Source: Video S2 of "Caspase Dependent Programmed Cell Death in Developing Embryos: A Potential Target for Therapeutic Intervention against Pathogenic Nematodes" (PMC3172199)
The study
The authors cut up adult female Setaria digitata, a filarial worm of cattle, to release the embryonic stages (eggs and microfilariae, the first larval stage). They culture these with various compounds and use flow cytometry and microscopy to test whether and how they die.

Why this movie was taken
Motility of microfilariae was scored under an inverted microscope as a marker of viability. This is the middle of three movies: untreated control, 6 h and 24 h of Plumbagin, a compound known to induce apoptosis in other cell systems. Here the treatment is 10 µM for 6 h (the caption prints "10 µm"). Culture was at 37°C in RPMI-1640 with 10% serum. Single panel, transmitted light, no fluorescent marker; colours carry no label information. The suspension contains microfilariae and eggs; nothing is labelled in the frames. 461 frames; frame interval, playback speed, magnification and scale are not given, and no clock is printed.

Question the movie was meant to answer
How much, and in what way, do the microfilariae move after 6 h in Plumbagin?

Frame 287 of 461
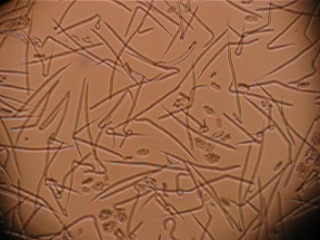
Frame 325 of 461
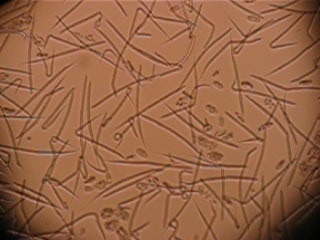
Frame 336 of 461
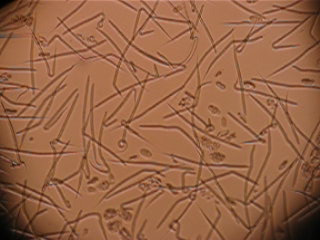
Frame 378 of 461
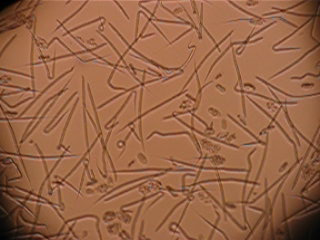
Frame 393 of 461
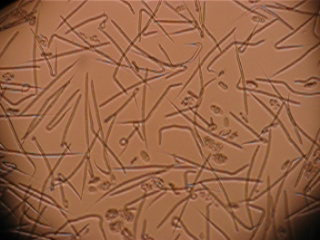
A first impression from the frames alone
Larvae that touch each other leave long-held postures close together in time. Seen: in the sampled close-ups from about frame 79 to 263, the bowed larva keeps a smooth bow, the upright larva keeps its kink, the teardrop hangs nearly vertical and the hook stays closed. At 277 the bowed larva's free limb is sharply angled with a crooked tip while the upright larva is losing its kink; by 287 the kink is gone, and between about 290 and 316 the teardrop tilts. The bowed larva is active again at 393-408, and the hook on the upright larva opens by 421. The nearby eggs do not rearrange. Inference: activity or release may pass along contacts, either by mechanical push or by touch-evoked excitation of larvae that are responsive but quiet. If so, stillness after 6 h would partly be a raised threshold for movement, not paralysis. The sample is one group and coincidence is possible. The bowed larva may also have bent slightly at the crop edge around frames 51-66, so it was not strictly inert before.

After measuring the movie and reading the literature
Quiet larvae shift posture; contagion not shown
After six hours of drug three larvae that had mostly held a posture changed it one at a time, but only one of the three changes closely followed a bout in the touching bowed larva, so the movie does not show movement passing from larva to larva.

The decisive experiment, touching isolated still larvae, is missing, and two measurements lean towards coupling; they are given below.

After 6 h in Plumbagin this sample sits between thrashing controls and a still 24 h sample: tile correlation at 5 frames is 0.37, 0.90 and 0.99. At 6 h many larvae hold a pose and later shift.

Seen: with eggs held still by stabilisation, an upright larva's kink opens at 273-285, a teardrop loop tilts at 308-311, and a hook opens from 414-416 and then waves. A bowed larva bends at 266-281. Camera motion is ordinary at the three changes.

The proposed chain is weak. The bowed larva was moving well before 263. It has seven detected bouts; up to the kink's opening there were four, and the kink opened in one. Lags from its last bout onset are 7, 42 and 26 frames, so one of three changes follows closely, where a random frame does so (within 10 frames) 17% of the time. The teardrop has another candidate cause: an active larva sweeps over it in those frames while the bowed limb is still. The group shows 6 steps in frames 263-408; a box that size typically holds 5.

Field-wide, 116 steps show no excess of coincident pairs at 30-60 px. One of nine tests is nominally positive: 21 close pairs against 14.4, p=0.045. Several of those look like one body or one sweeping larva, a judgement by eye. Implanted followers at 10% of events were detected with 70% power, so only a rare effect could hide.

Also against my reading: bowed-limb activity correlates with the upright-kink region (r=0.35, p=0.008), weakly with the teardrop (p=0.08), and not with the hook or two distant regions. The bowed body crosses or borders the first two regions, so its own movement can produce this. Local mechanical coupling in that single pair stays possible.

Neither other movie can test the idea: nothing is held in the control, almost nothing moves at 24 h. The passages and figures examined report no larval posture or contact. The nearest opened paper shows vibration revealing live, still C. elegans.

What remains: a mostly still larva, the hooked one, could still move after 6 h. Its trigger, and whether touch matters, are untested.

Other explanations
A. Mechanical coupling in the bowed/upright pair: the bend at 267-275 freed or pulled the upright larva's upper arm. For: lag 7 frames, adjacent bodies, r=0.35. Against: one instance, 3 of 4 bouts without it, correlation confounded by overlap. About 30% for this pair only (compatible with the best explanation elsewhere).
B. Touch-evoked excitation, so 6 h stillness is a raised threshold. For: same pair; the hooked larva, mostly still to about 413, then waves actively, so it is not paralysed. Against: no clear field-wide excess; the right-hand larva's free end comes up to the crescent egg beside the hook at about 57-65, 113-121 and 267-290 without opening it (contact with the hook itself not shown). About 8%.
C. Stage movement triggers or mimics the changes. Camera shift at 272-285, 306-316 and 412-422 is at most 1.7-1.9 px over 8 frames (movie 90th percentile 3.3). Against it: eggs stay put; though egg-region activity rises mildly, to 2.2-2.3, at 262-285 and 412-422. About 5%.
D. Overlap in projection without touch. Cannot be excluded.

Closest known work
PMC7660079 (opened, passages) is the nearest: live but still aged C. elegans are revealed by vibration (>93% of live worms respond). Same: stillness is not death. Different: species, no drug, imposed stimulus, no worm-to-worm contact. What would be new is only contact between larvae as the trigger, and that is not shown here.
PMC5438190 (abstract only): classical touch assay in C. elegans.
PMC8402443 (abstract only): body contact as a tracking problem.
PMC13436727 (keyword search, a check: one match, in Methods, nothing on touch) and PMC11161659 (keyword search, a check: no match): motility assays that include microfilariae.
Seven searches showed no paper on movement passing between touching microfilariae; a limited search.

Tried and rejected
First stabilisation failed with a library error, replaced. A per-pixel step detector gave 446 overlapping events dominated by sway and residual shift, replaced by a tile detector, which still includes fragments and sway. Pixel-difference comparison between movies was unusable because of stage movement in S3; tile correlation was used. The bowed larva's other end was dropped as an ROI because other larvae cross it. The earlier argument that the bowed larva was active in the preceding 10 frames at 53% of times used hand-merged bouts; it is replaced by bout onsets (17%). Bodies were dated by ROI and eye, not skeletonised. The step detector cannot date events after about frame 408.

